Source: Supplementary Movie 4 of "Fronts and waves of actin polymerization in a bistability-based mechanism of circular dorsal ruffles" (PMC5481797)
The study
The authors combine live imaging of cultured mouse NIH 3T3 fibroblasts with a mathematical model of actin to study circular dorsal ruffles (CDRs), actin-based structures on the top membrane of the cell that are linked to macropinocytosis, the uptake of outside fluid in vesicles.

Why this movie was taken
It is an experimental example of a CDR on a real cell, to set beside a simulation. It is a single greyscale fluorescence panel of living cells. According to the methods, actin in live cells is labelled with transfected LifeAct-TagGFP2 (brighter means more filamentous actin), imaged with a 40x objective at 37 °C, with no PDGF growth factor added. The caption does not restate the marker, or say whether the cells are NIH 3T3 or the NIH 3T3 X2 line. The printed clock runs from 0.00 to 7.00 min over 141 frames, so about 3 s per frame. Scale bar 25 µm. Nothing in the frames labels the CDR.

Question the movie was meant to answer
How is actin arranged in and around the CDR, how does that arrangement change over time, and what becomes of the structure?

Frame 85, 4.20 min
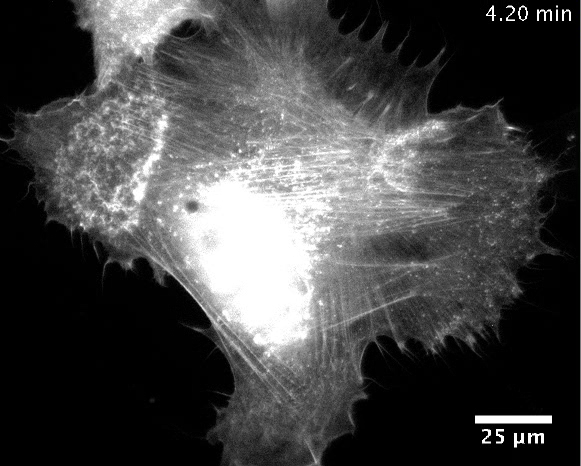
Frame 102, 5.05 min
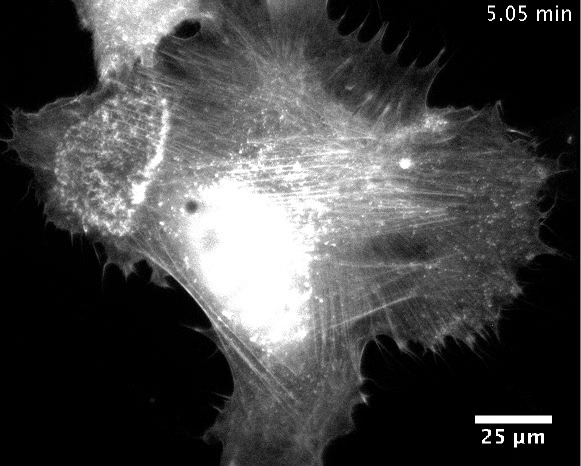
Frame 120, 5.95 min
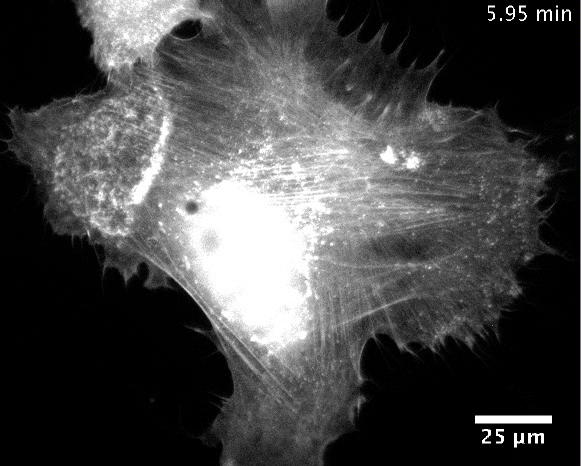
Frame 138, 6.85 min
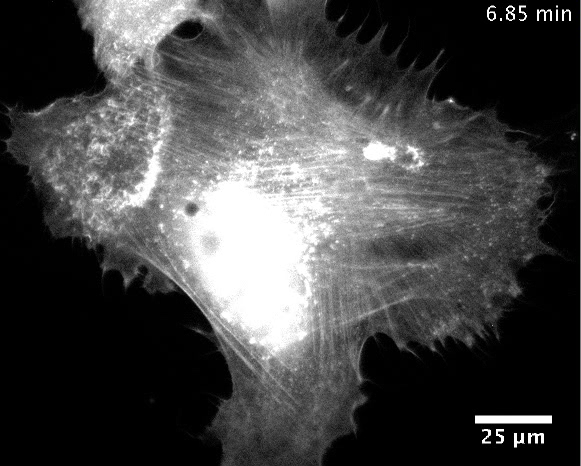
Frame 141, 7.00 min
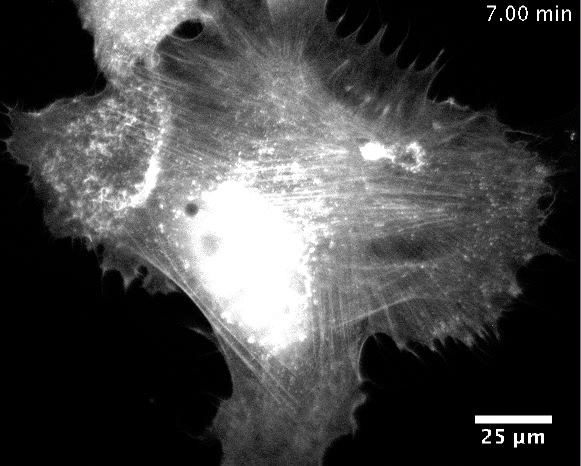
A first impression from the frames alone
One focus gives two unequal actin structures: a dense travelling lobe and an almost stationary hollow ring. Seen: two similar lobes at 5.65-5.95 min diverge. The one nearer the cell body stays dense and travels several µm toward it, while the outer one thins from about 6.25 min, hollows and becomes a beaded ring about 8-9 µm across by 6.85-7.00 min, still joined by a bridge. Established: a uniform excitable sheet started from a point would be expected to spread symmetrically. Inference: a cortical gradient (thickness, stress fibres, membrane supply or recovery after the earlier band) may break the symmetry. Alternatively, the ring may be a macropinocytic cup and the lobe a ruffle.

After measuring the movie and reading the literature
A lopsided young ruffle, not two separate structures
In one event in one fibroblast, a bright actin spot opens into a small lopsided ring: the side toward the cell body grows thick and bright, while the side toward the cell edge fades and then comes back as a thin beaded arc.

What cannot be tested here comes first: this is one event in one cell, without height, membrane or fluid signal, and it is still changing when the movie ends. The cause of the asymmetry is untested.

Circular dorsal ruffles (CDRs) are actin rings on the upper cell surface that usually begin at a point, widen and close. On the right of this cell, away from the large ruffle the paper discusses, an actin spot appears at about 4.6-4.8 min where an earlier diffuse band had just faded. The first reader saw it become two things: a dense lobe travelling toward the cell body and a nearly stationary lobe that hollows into a ring.

The event is real, with no relevant drift, bleaching or splice. The spot is one component until frame 113, then two similar lobes that become unequal.

The description needs correcting. The hollow does not open within the outer lobe. It starts as the gap between the lobes and drifts outward by about 2.4 µm. A ridge surrounds it on 39-47 of 48 rays throughout, with the dense lobe as one side, although the south to south-west side is weak early. The inner lobe mostly widens, its front advancing at 7.0 µm/min. The outer arm first moves out at 6.6 µm/min, then retreats and reappears.

Several measurements go against a simple account. The brightest part of the inner lobe does move away from the ring. At a low threshold the outer arm neither moves fast nor retreats. The imbalance in total signal peaks near frame 129 and then shrinks. Depletion in the hollow is not shown, since control spots darken as much.

I favour one small CDR opening unevenly (about 70%, 1 of 1 event). A separate macropinocytic cup (15%) or a second pulse (10%) remains possible.

The idea of a cell-body gradient is not supported beyond this event. Two other rings look denser on that side by eye, but once exterior signal is subtracted, neither has its strongest contrast there (2 of 2 against, one clipped). The simulation spreads almost symmetrically.

The paper does not mention this site; Fig. 5b shows only the large CDR. The same group's 2015 study describes point initiation, splitting into arcs, one-sided decay and speeds of 0.12-0.13 µm/s. What is left as new is a single fluorescent example of a fading and returning outer arc, of limited interest.

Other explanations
1. Two structures from one focus (ruffle plus separate macropinocytic cup): about 15%. For: the late outer structure is nearly closed and beaded, and the brightest part of the inner lobe moves away from it. Against: its dim centre began as the gap between the lobes, ringed from f115 on. Not excluded without dye or z data.

2. A second pulse inside the opened gap builds the late outer arc: about 10%. For: retreat in f124-129, then reappearance, with outer excess doubling from f129 to f141. Against: a dim remnant persists at threshold 130.

3. Two independently nucleated structures: about 4%. Against: one component until f113, then a V-shaped split.

4. Drift, bleaching or splicing: under 1%. Saturation makes the inner lobe look more solid than can be known.

Cause (cell body, refractoriness after the earlier band, chance): cannot be separated in one event.

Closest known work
Nearest: PMC4289068 (Bernitt 2015; opened; text passages only, figures and movies not viewed). Same: CDRs start from points; a circular wave splits shortly after formation into two lateral pulses; CDRs separate into arc-shaped parts; asymmetry near nucleus or edge; in one kymograph the front in one direction 'becomes unstable and partially decays, leading to an asymmetric profile'; 0.13 µm/s just after formation, mean 0.12 µm/s on disk-like cells. Left as new: one fluorescent record, at 3 s per frame, of a focus whose inward arc thickens while its outward arc fades and re-forms. I did not find that in the passages read; a detail, not a new kind of behaviour.

PMC5481797 (source; opened): point initiation and symmetric simulated spread.

PMC5902610 (opened by keyword passages): recurrent, polarized CDRs; this split not found in those passages.

PMC7616836 (not opened; abstract opening only): 'stalled-wave' cup review, relevant to the cup rival.

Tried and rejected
A first hollow tracker with a free window wandered off; a fixed window, fill-holes and a 48-ray ridge test replaced it. Fixed-window values at f113-115 and some gap positions in a check sit on the wrong spot and are not used. Depletion below baseline was dropped because controls fall as much. The common orientation 'dense side toward the cell body', which I first took from raw brightness, was dropped after exterior subtraction; ring centres were hand-placed and s2 is clipped (SE 62% saturated), so that test is not decisive either way.

